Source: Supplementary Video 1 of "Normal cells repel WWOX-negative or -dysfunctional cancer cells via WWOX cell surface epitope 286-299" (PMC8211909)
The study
The authors place cells with functional WWOX, a tumour suppressor protein partly anchored at the cell membrane, opposite cells that lack WWOX or have a dysfunctional form. They film how the two populations behave and test the role of WWOX regions exposed at the cell surface.

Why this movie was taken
It is a co-culture migration assay with mouse embryonic fibroblasts (MEFs) differing in the Wwox gene. Wild-type Wwox+/+ MEFs, labelled with CellTracker Green, are on the left; Wwox-/- knockout MEFs, labelled with CellTracker Red, are on the right. The dyes mark which population a cell came from. Cells were grown for 24 h in the two chambers of a culture insert, which was then removed, leaving a cell-free gap of nominally 500 ± 50 µm. Medium with 10% FBS, 37 °C, 5% CO2. Single panel, transmitted light with green and red fluorescence overlaid; one picture every 10 min. No clock or scale bar is visible in the first and last frames. The dark clumps on the right are not explained in the text.

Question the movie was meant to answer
How do the cells of each population move and change in appearance over time when they face each other across the gap?

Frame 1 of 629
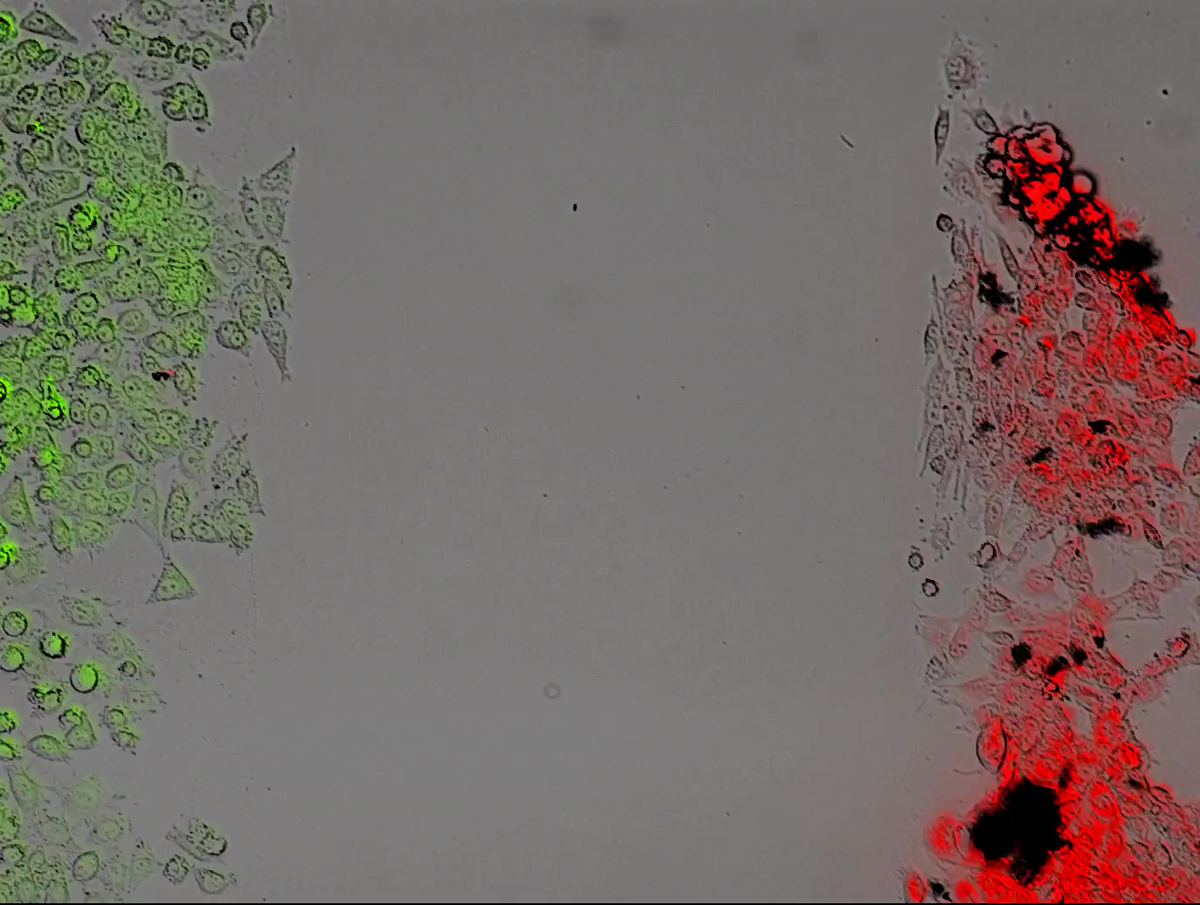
Two fibroblast populations have just lost the wall between them, and neither has yet moved appreciably into the open substrate. Fibroblasts normally enter free space by extending actin-driven lamellipodia, gripping the matrix through integrin adhesions and contracting the rear. Contact with neighbours usually suppresses protrusion on that side, so edge cells polarize toward the gap. Here the wild-type MEFs carry CellTracker Green and the Wwox-/- MEFs CellTracker Red. The dyes are retained in the cytoplasm and diluted by division, so they report origin, not WWOX activity. The experiment asks whether WWOX, partly exposed at the membrane, changes how cells advance, and whether each population responds to the other before or at contact.

The wild-type cells form a loose, uneven margin of polygonal and triangular spread cells, with rounder cells behind that may be dividing or poorly attached. The knockout cells are packed more tightly along part of their edge, where slender, weakly labelled cells lie parallel to the former insert wall, an alignment probably imposed by that wall and not yet a migratory polarity. Strong dye surrounds dark clumps in the knockout population; these could be piled-up or dying cells, or dye aggregates. Starting density is uneven on both sides, which could itself affect migration.

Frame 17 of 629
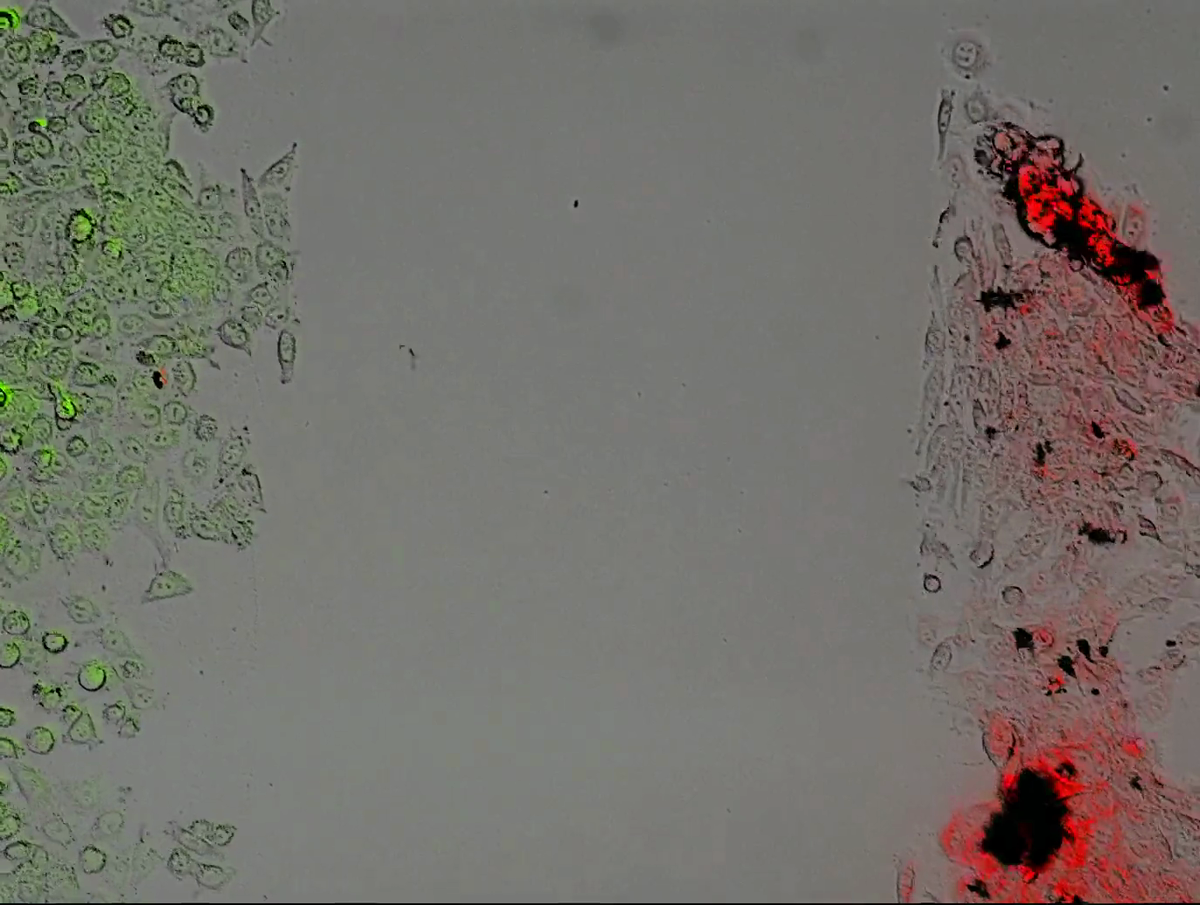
Over roughly 40 min (each 10-min picture fills four frames of the file), neither population has begun to invade the gap; the margin cells are still remodelling their shape and grip while both fronts hold their starting lines. At the wild-type edge, one triangular cell has drawn in to a compact spindle lying along the margin, and the isolated triangular cell behind it has flattened and shifted slightly. The knockout cells stay aligned with the former wall. One rounded cell there extends a short process toward the gap, and one of two round cells nearby has become irregular, probably spreading onto the substrate. Such a short lag is expected while fibroblasts test adhesions in several directions before committing to a front-rear axis.

CellTracker loses roughly a third of its signal in the wild-type cells and half in the knockout cells, most of it in the first 20 min, far too quickly for division to account for it. Photobleaching is likelier, so fading says nothing about WWOX. The dark clumps largely persist, while the upper one has become more compact, as an aggregate of rounded or dying cells might.

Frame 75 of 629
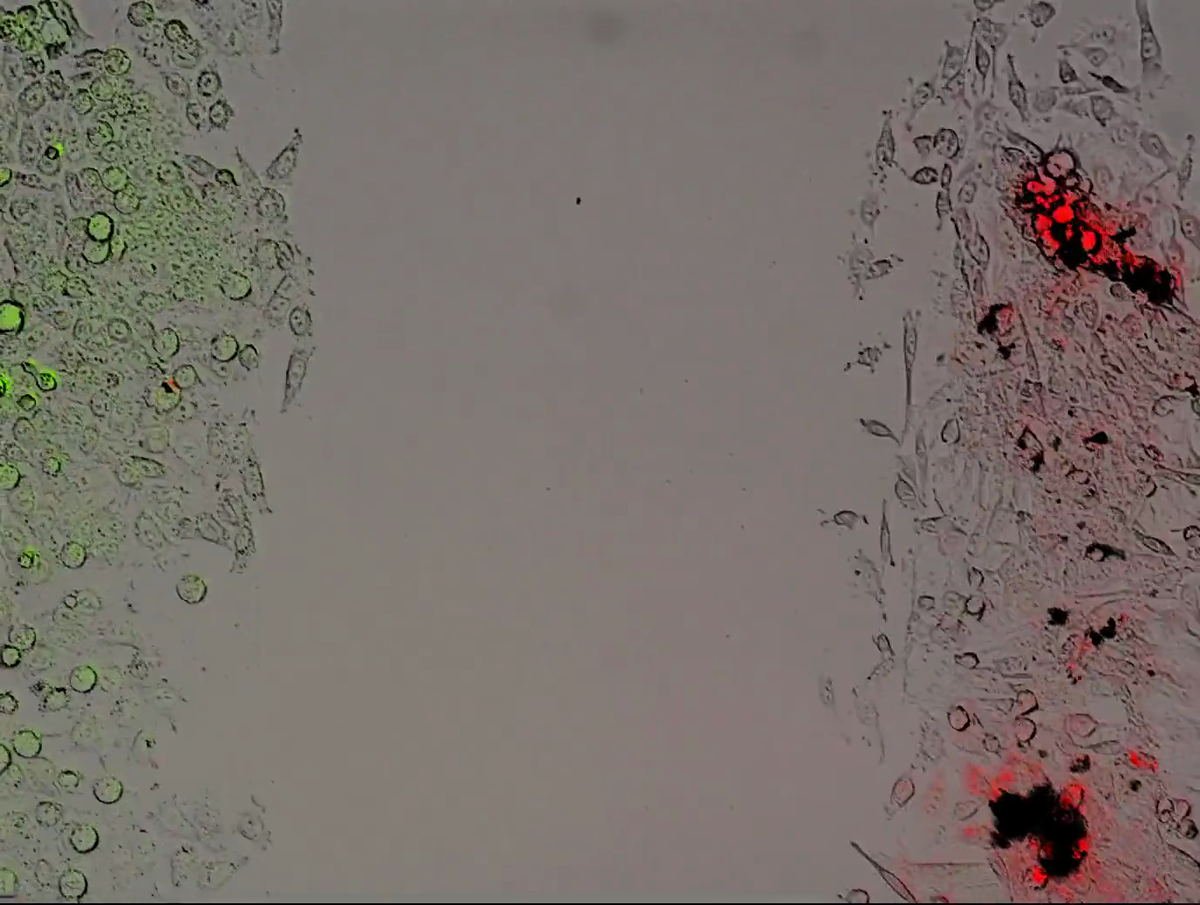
Over about 2 h 20 min, the knockout population has begun invading the gap while the wild-type front barely advances. Within about 1 h 20 min the first Wwox-/- cells had left their margin, and others have followed as scattered spindle-shaped cells, some trailing long tails. This is individual migration with weak cohesion rather than movement as a sheet. Knockout cells also fill the bare area beside the upper clump, so open space alone could explain their dispersal; attraction to wild-type cells is not shown. That clump has loosened into rounded cells and shrunk, which suggests it held living cells as well as debris.

Near the lower clump, a large knockout cell rounds up, indents after 20–30 min, and within the next 10 min becomes about four lobes that separate into smaller round cells. Rounding of ordinary mitotic length followed by several lobes at once favours a multipolar division, although apoptotic blebbing can look similar early on.

More wild-type cells have rounded up. The isolated triangular one has been round for about 50 min, still within the range of a mitosis, so it could be preparing to divide or losing adhesion. Beside it in the sheet, a round wild-type cell now holds the dark particle that carries knockout dye, probably by engulfing it.

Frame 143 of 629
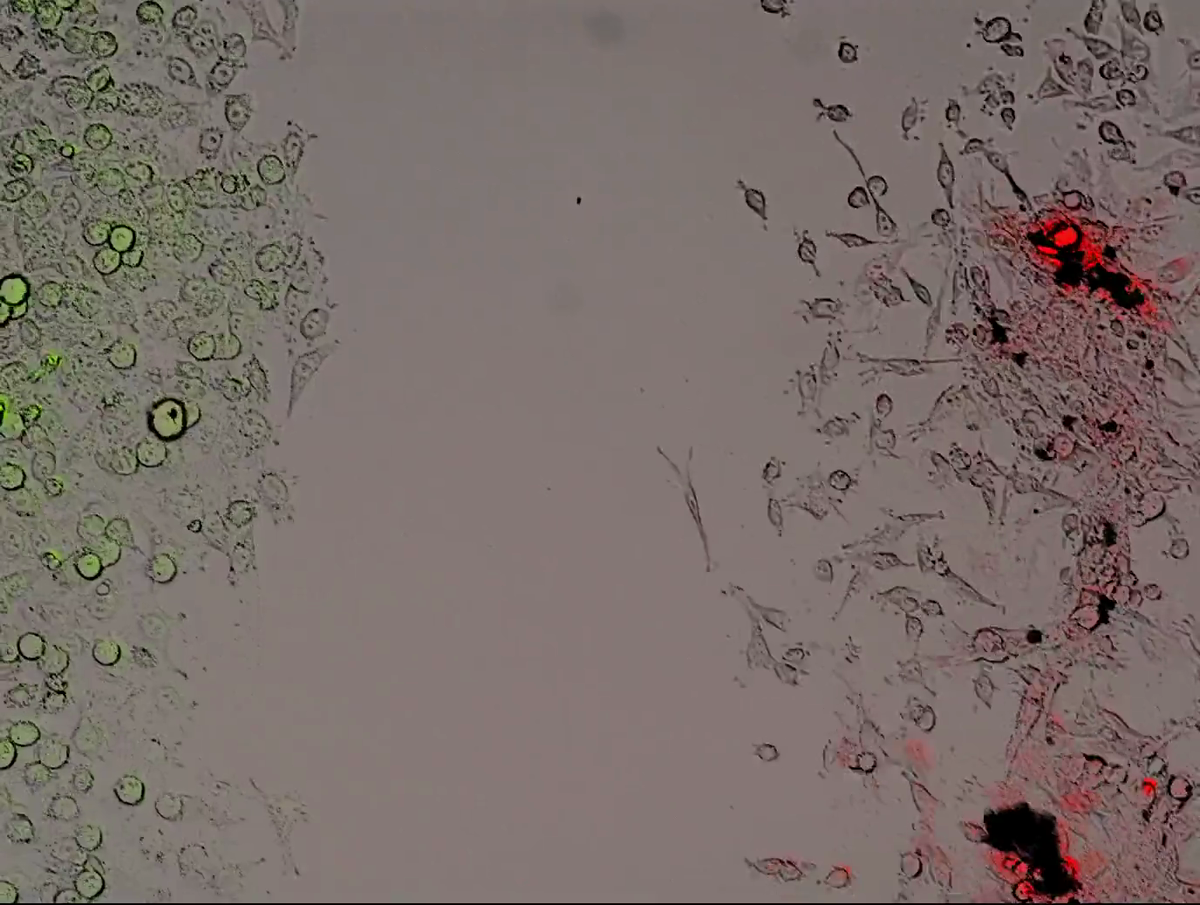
Over about 2 h 50 min, the knockout MEFs disperse deeper into the gap as separate cells while the wild-type front still holds close to its line. Taking the nominal gap as scale, the leading Wwox-/- cells gain roughly 100 µm, about 35–40 µm per hour. The farthest appears to be a large, thinly spread, many-armed cell that crept forward, then narrowed into a forked spindle and moved faster, as expected when competing protrusions yield to one dominant axis. Near the lower clump, the small cells from the lobed knockout cell spread onto the substrate within about 30 min, which favours multipolar division over death.

Behind them the knockout layer opens. Its cells draw together into a cord around the small dark clumps, leaving bare substrate nearby. Those clumps travel with the cells, so they are probably attached to them, and contraction between adherent cells probably gathers them.

Wild-type cells remain crowded, with more rounded ones. The isolated one stays round without dividing, now for more than 3.5 h, longer than mitosis usually takes, so lost adhesion or stress is likelier. The cell holding the dye-bearing particle swells, as if the meal were engulfed debris. Slow wild-type advance could therefore reflect poor adhesion as well as genotype, and nothing yet shows the populations sensing each other.

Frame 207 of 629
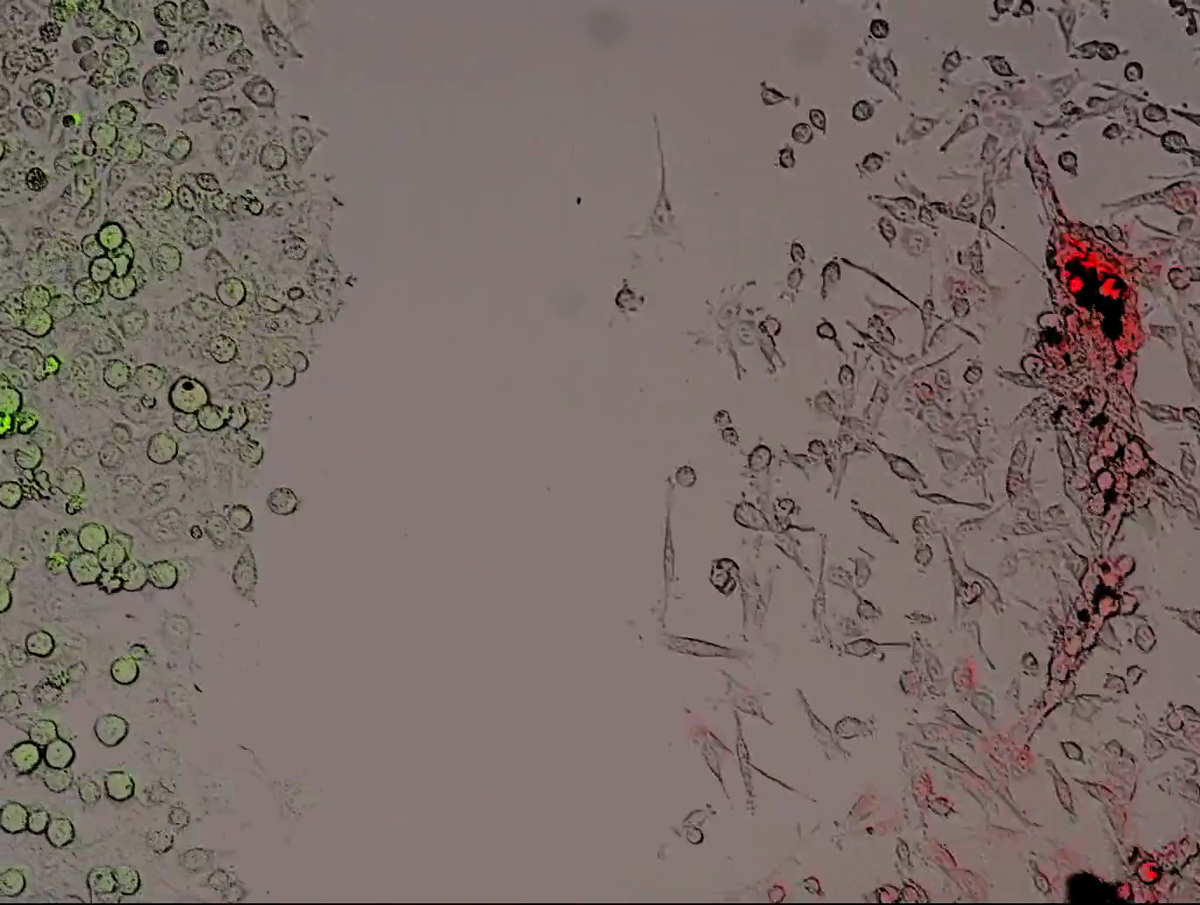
Over about 2 h 40 min, the knockout population splits further into two behaviours: single cells spread through the gap, while cells behind them contract into a taut cord. Adherent cells probably pull on one another through actomyosin and cell-cell contacts. The broad layer narrows, cells round up within it, and the upper dark clump swings into line with the cord, whose ends taper like tethers under tension. Later the lower clump moves away from the gap, consistent with pulling by attached cells, though drift is possible.

The knockout advance is uneven. The forked spindle, or a similar successor, gains little ground and turns along the front, while cells beside the upper clump catch up, gaining roughly 100 µm. Cells repeatedly switch between round, spread and elongated forms, suggesting exploratory migration with changing polarity.

The wild-type margin shifts only slightly, with a small bulge above and more rounded cells below, so poor adhesion remains a plausible brake. The populations still do not touch, and nothing establishes sensing at a distance.

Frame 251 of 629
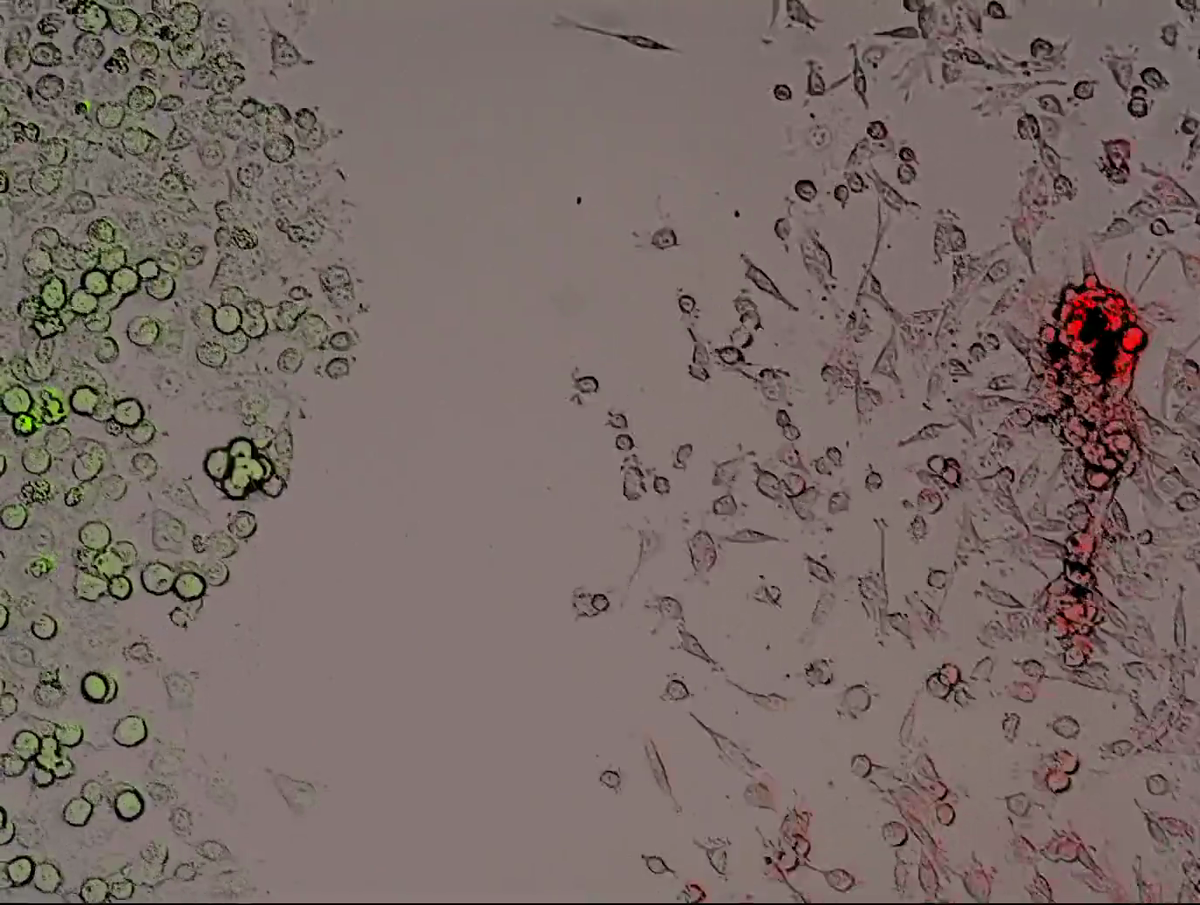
The knockout population's contracted cord now loses its anchorage and shortens, which strengthens the case that its cells had been holding it under tension. Over these 1 h 50 min, the lower tail first stays stretched. Between about 1 h and 1 h 20 min it pulls in to a blunt knob, probably because its end adhesions failed. The upper tether shrinks later, and the upper clump rounds up and shifts toward the rest of the cord. Actomyosin contraction that outweighs substrate grip would produce this change, within about 20 min, from a strand to a compact aggregate.

Away from the cord, single Wwox-/- cells keep dispersing and the front edges forward unevenly. Several leaders are now small and rounded, while one spindle near the top crosses open substrate quickly in roughly the last 30–40 min, so persistence varies from cell to cell.

The wild-type margin advances only slightly. Near it, the swollen, particle-bearing cell is hidden in a tight cluster of round cells, probably neighbours aggregating as they lose substrate grip and leave bare substrate around them, though division could contribute. The two populations remain apart.

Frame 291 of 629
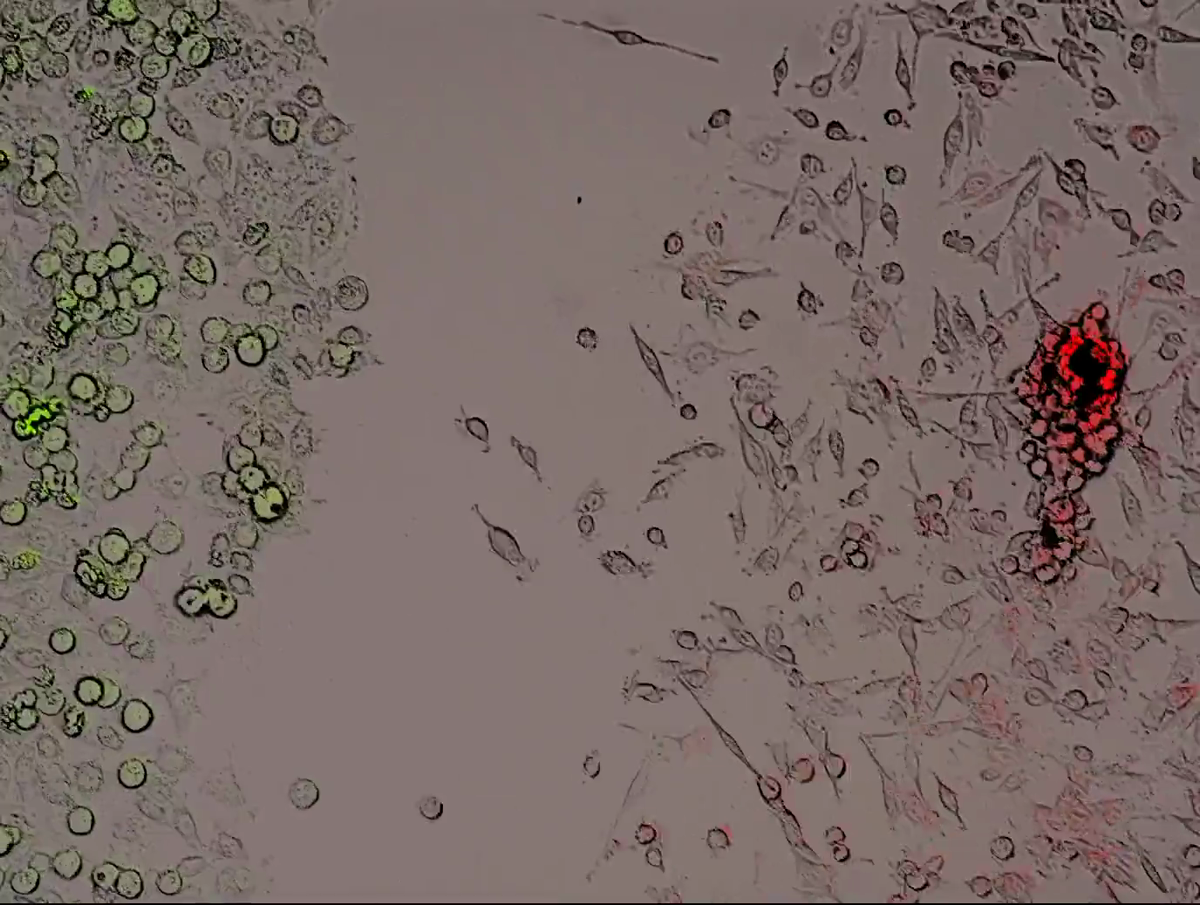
The knockout front now sends separate scouts past mid-gap, and their advance comes in bursts as cells regain grip. Over these 1 h 40 min, one large leader stays round until about 1 h, spreads into a spindle within the next 20 min, then heads toward the wild-type side; two smaller leaders elongate and follow late. Renewed adhesion and front-rear polarity probably drive this switch. The top spindle stretches at both ends but scarcely travels, as expected if opposing protrusions balance.

The wild-type sheet holds its line. A second isolated triangular cell, which has lain spread at its lower edge, rounds up abruptly in the last 10 min or so, while a knockout cell rounds nearby. Mitosis or lost grip could explain either, so the coincidence is not evidence of sensing. The marginal cluster loosens and again shows a cell with a dark particle, so that cell had probably joined the cluster rather than disappeared.

The contracted cord shortens from both ends into a teardrop, supporting continued actomyosin pulling. No contact between the populations is visible yet.

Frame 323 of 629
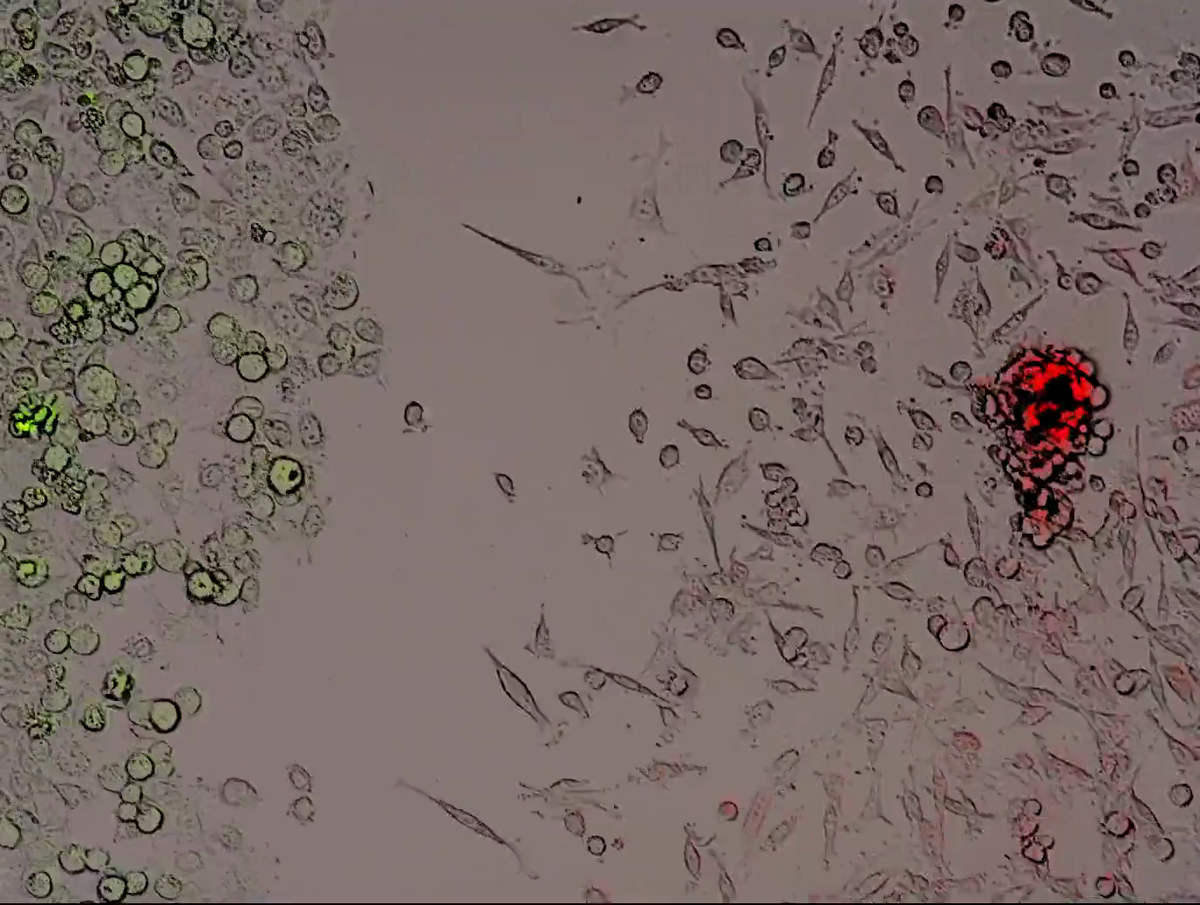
The knockout scouts now come within roughly two cell diameters of the wild-type margin, but they do not converge on it in a coordinated way. Over these 1 h 20 min, a small, mostly rounded Wwox-/- leader gets closest. One round scout spreads within the first 20 min and is an elongating spindle by about 40 min, its process pointing toward the wild-type side. A round cell lower in the gap makes a similar switch but then barely travels. The large leader rounds up, respreads and probably moves along the gap, so directions differ and attraction remains unproven.

The isolated, formerly triangular cell at the lower wild-type edge divides: it furrows between about 20 and 30 min, roughly 40 min after rounding, and leaves two daughters. That is a normal bipolar mitosis of ordinary length, so at least some wild-type rounding is cell division.

The wild-type margin still holds, while its particle-bearing cell separates from neighbours. The knockout teardrop shortens further, consistent with continued contraction. I see no clear contact between the populations.

